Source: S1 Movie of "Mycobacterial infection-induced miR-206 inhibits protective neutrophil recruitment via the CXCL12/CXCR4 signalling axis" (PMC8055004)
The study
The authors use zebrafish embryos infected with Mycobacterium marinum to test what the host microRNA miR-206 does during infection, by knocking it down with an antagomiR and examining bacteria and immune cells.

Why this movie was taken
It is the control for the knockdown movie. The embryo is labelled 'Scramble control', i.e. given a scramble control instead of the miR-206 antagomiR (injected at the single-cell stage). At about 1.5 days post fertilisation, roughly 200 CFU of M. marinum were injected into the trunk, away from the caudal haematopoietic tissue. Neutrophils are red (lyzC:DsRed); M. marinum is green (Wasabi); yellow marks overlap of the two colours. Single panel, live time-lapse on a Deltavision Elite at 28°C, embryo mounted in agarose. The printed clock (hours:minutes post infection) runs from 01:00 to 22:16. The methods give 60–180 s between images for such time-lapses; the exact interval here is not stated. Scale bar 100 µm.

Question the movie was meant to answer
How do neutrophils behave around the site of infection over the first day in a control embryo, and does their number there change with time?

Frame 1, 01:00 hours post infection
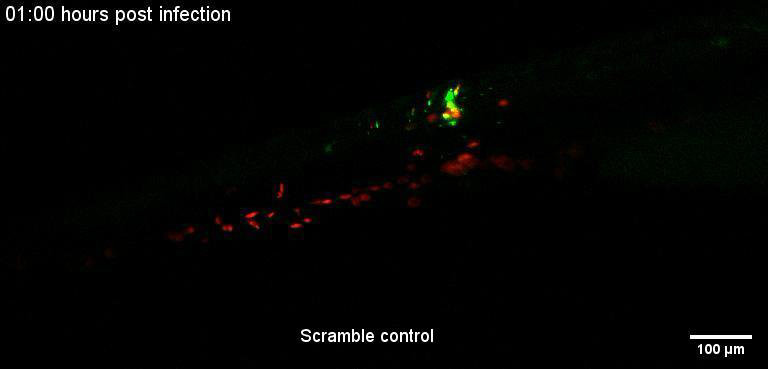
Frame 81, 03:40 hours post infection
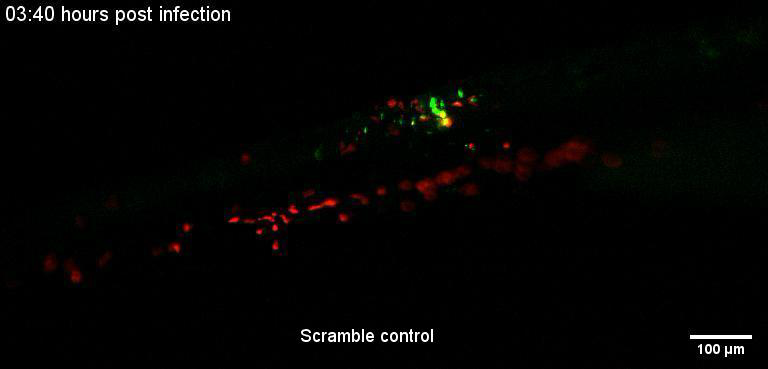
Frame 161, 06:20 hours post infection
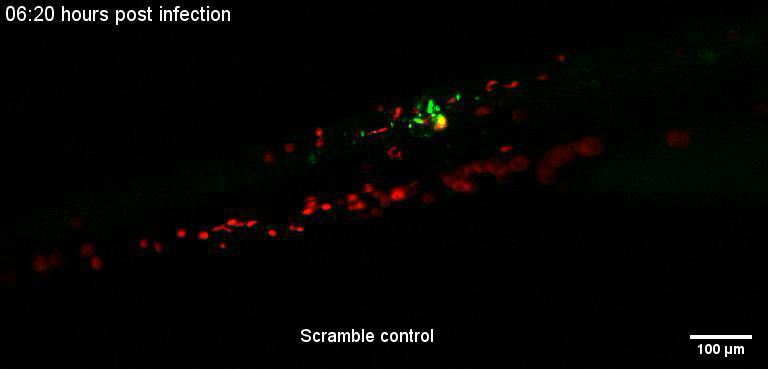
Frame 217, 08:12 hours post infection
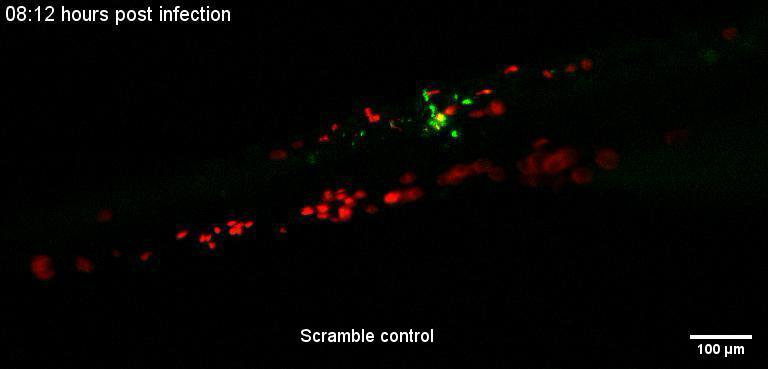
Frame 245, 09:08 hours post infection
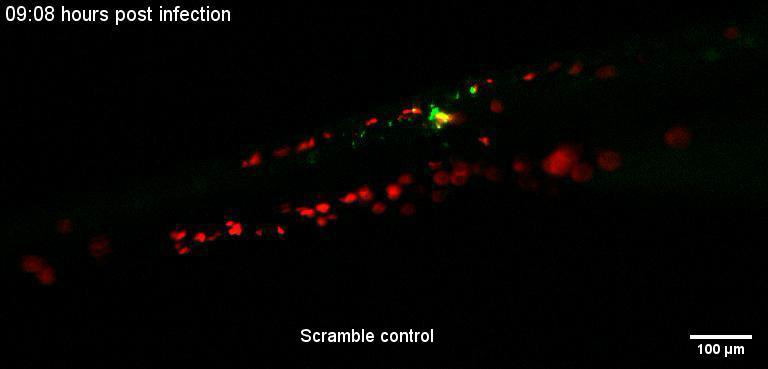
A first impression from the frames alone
A double-labelled core outlasts every neutrophil visit and seems to be replenished by them. Seen: a compact overlap of DsRed and Wasabi stays at the focus from 01:00 to 22:16 while the neutrophils around it come and go. It shrinks near 08:12, 11:16 and 18:52. It enlarges again when neutrophils press on it (09:08, 13:40, 19:00) and stays bright at 20:20 after visitors leave. Known: M. marinum lives mainly in macrophages, which can engulf dying neutrophils. Inference: an unlabelled macrophage may take in neutrophil material repeatedly, or one infected neutrophil may be immobilised there. Bleed-through from bright bacteria or depth overlap could mimic part of it.

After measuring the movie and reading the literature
Neutrophil-red patch stays on bacteria for 21 hours
In one control zebrafish embryo, a cell-sized patch of neutrophil colour is present on the main clump of bacteria in all 320 frames examined over 21 hours while other neutrophils come and go, but the film cannot show whether it is one cell, a relay of cells, or a patch refilled by visitors.

First, what could not be tested. The film has no macrophage marker, no death marker, no tagged visitors and no depth, so neither refilling nor the identity of the red core can be established. The paired test for refilling was indecisive: core red was higher after 7 of 10 visits and lower after 3 (median +9 units, p=0.43), with 8 of 10 comparison windows distant in time.

What is seen is persistence. In 320 of 320 frames from one control embryo, red neutrophil signal overlaps the main clump of Mycobacterium marinum. The patch is about 14-17 um across. It is already double-coloured at 01:00. Other red-green contacts last a median of 4 min and at most 2.2 h. Equally bright bacteria beside it have a red-to-green ratio of 0.19, the core about 1, so bleed-through is not the main source.

The core looks larger while neutrophils press on it. That link has no delay and fades within 40 min, as overlap in a projected image would give. It was clear at 09:08 and absent at 13:40.

Some measurements go against a passive resident. Visitor-free core red falls to 201 at 5-9 h and is 227 at 13-17 h; isolated area rises from 52 to 73 px after 10 h. Green rises as well, 22% of core red pixels are saturated, and around the largest visit red goes 76, 110, 71. The overall lack of trend comes from frames chosen with a size cap and is weak evidence.

I favour an early resident, one or a few arrested infected neutrophils or their remnant (about 50%). A relay is a serious rival (about 30%): the longest stretches nearly free of visitors last under 2 h, within the dwell of an ordinary neutrophil in Fig 3D, and frames 185-199 and 241-259 could hide a hand-over. Refilling of a macrophage stays at about 12%.

The knockdown film also keeps overlap throughout, 16 of 16 measured frames, but its strong red display hides any single core.

The paper shows the yellow core in Fig 4D and plots flat control overlap in Fig 4F, without discussing a lasting core in what I read. Still pioneer neutrophils visited by others are known in zebrafish wounds. What remains new is small: 21 h of unbroken neutrophil red at one clump in one embryo, next to a reported dwell of 1.3 h.

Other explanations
1. Relay of different neutrophils at a favoured place: about 30%. For: the paper's control dwell averages about 1.3 h, up to about 2.1 h (Fig 3D); crowded, ambiguous frames 185-199 and 241-259; changing offset; visitor-free stretches (about 15.0-15.4 h and 20.3-22 h) are no longer than one dwell. Against: no clear hand-over in the 160 frames inspected at 4 min, but a quick one could be missed.
2. Macrophage refilled by visitors: about 12%. For: core red up after 7 of 10 visits; dip at 5-9 h recovers after the 09:08 visit. Against: p=0.43; returns to 71 after the largest visit; no delayed correlation; no macrophage or uptake visible; green rises in parallel.
3. Depth overlap as the sole cause: about 5%; likely contributes to size changes. Against: red and green stay together while the focus moves from (448,119) to (444,98) px.
4. Bleed-through or autofluorescence: about 3%. Against: R/G 0.19 in equally bright bacteria. An unlabelled embryo is lacking.

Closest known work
Nearest opened: PMC8055004 (source; shows and averages the overlap, does not follow one core) and PMC8298094 (passages; zebrafish wounds: a rounded non-motile pioneer neutrophil becomes the centre other neutrophils visit, and swarming cells release debris). Same: a still, neutrophil-derived centre with visitors. Differs: sterile damage, no bacteria; a 21-h duration was not found in the passages read.
PMC5529371 (passages): neutrophils near M. marinum without evident phagocytosis; cites work that they take up infected macrophages. Speaks against a directly infected neutrophil, at a different age and route.
PMC9890051 (passages): neutrophil tracks at M. marinum tail-fin sites; no lasting core in the passages read. It cites Hosseini 2016 on efferocytosis and extrusion of leukocytes, nearest by title, not found in the open collection, not read.
PMC6746390 (abstract only): neutrophil-to-macrophage shuttling of fungal conidia.
PMC3638950: attempted, not available.
Left as new: only the 21-h continuity of neutrophil red at one clump in one embryo, set against the paper's 1.3-h dwell.

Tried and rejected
A check cropped off the top of the field and lost the core; discarded. The linking in a check included the clock text; replaced in a check. Unpaired visited-versus-free comparison is confounded by time. No splices or jumps among decoded frames. Other neutrophils brighten from 126 to about 150 while isolated core red does not trend, so slow relative decline is possible. A claim that visitor-free stretches rule out a relay was dropped, as they are shorter than one ordinary dwell. The claim that the core is flat over time was narrowed because of the 5-9 h dip and the 90-px cap.

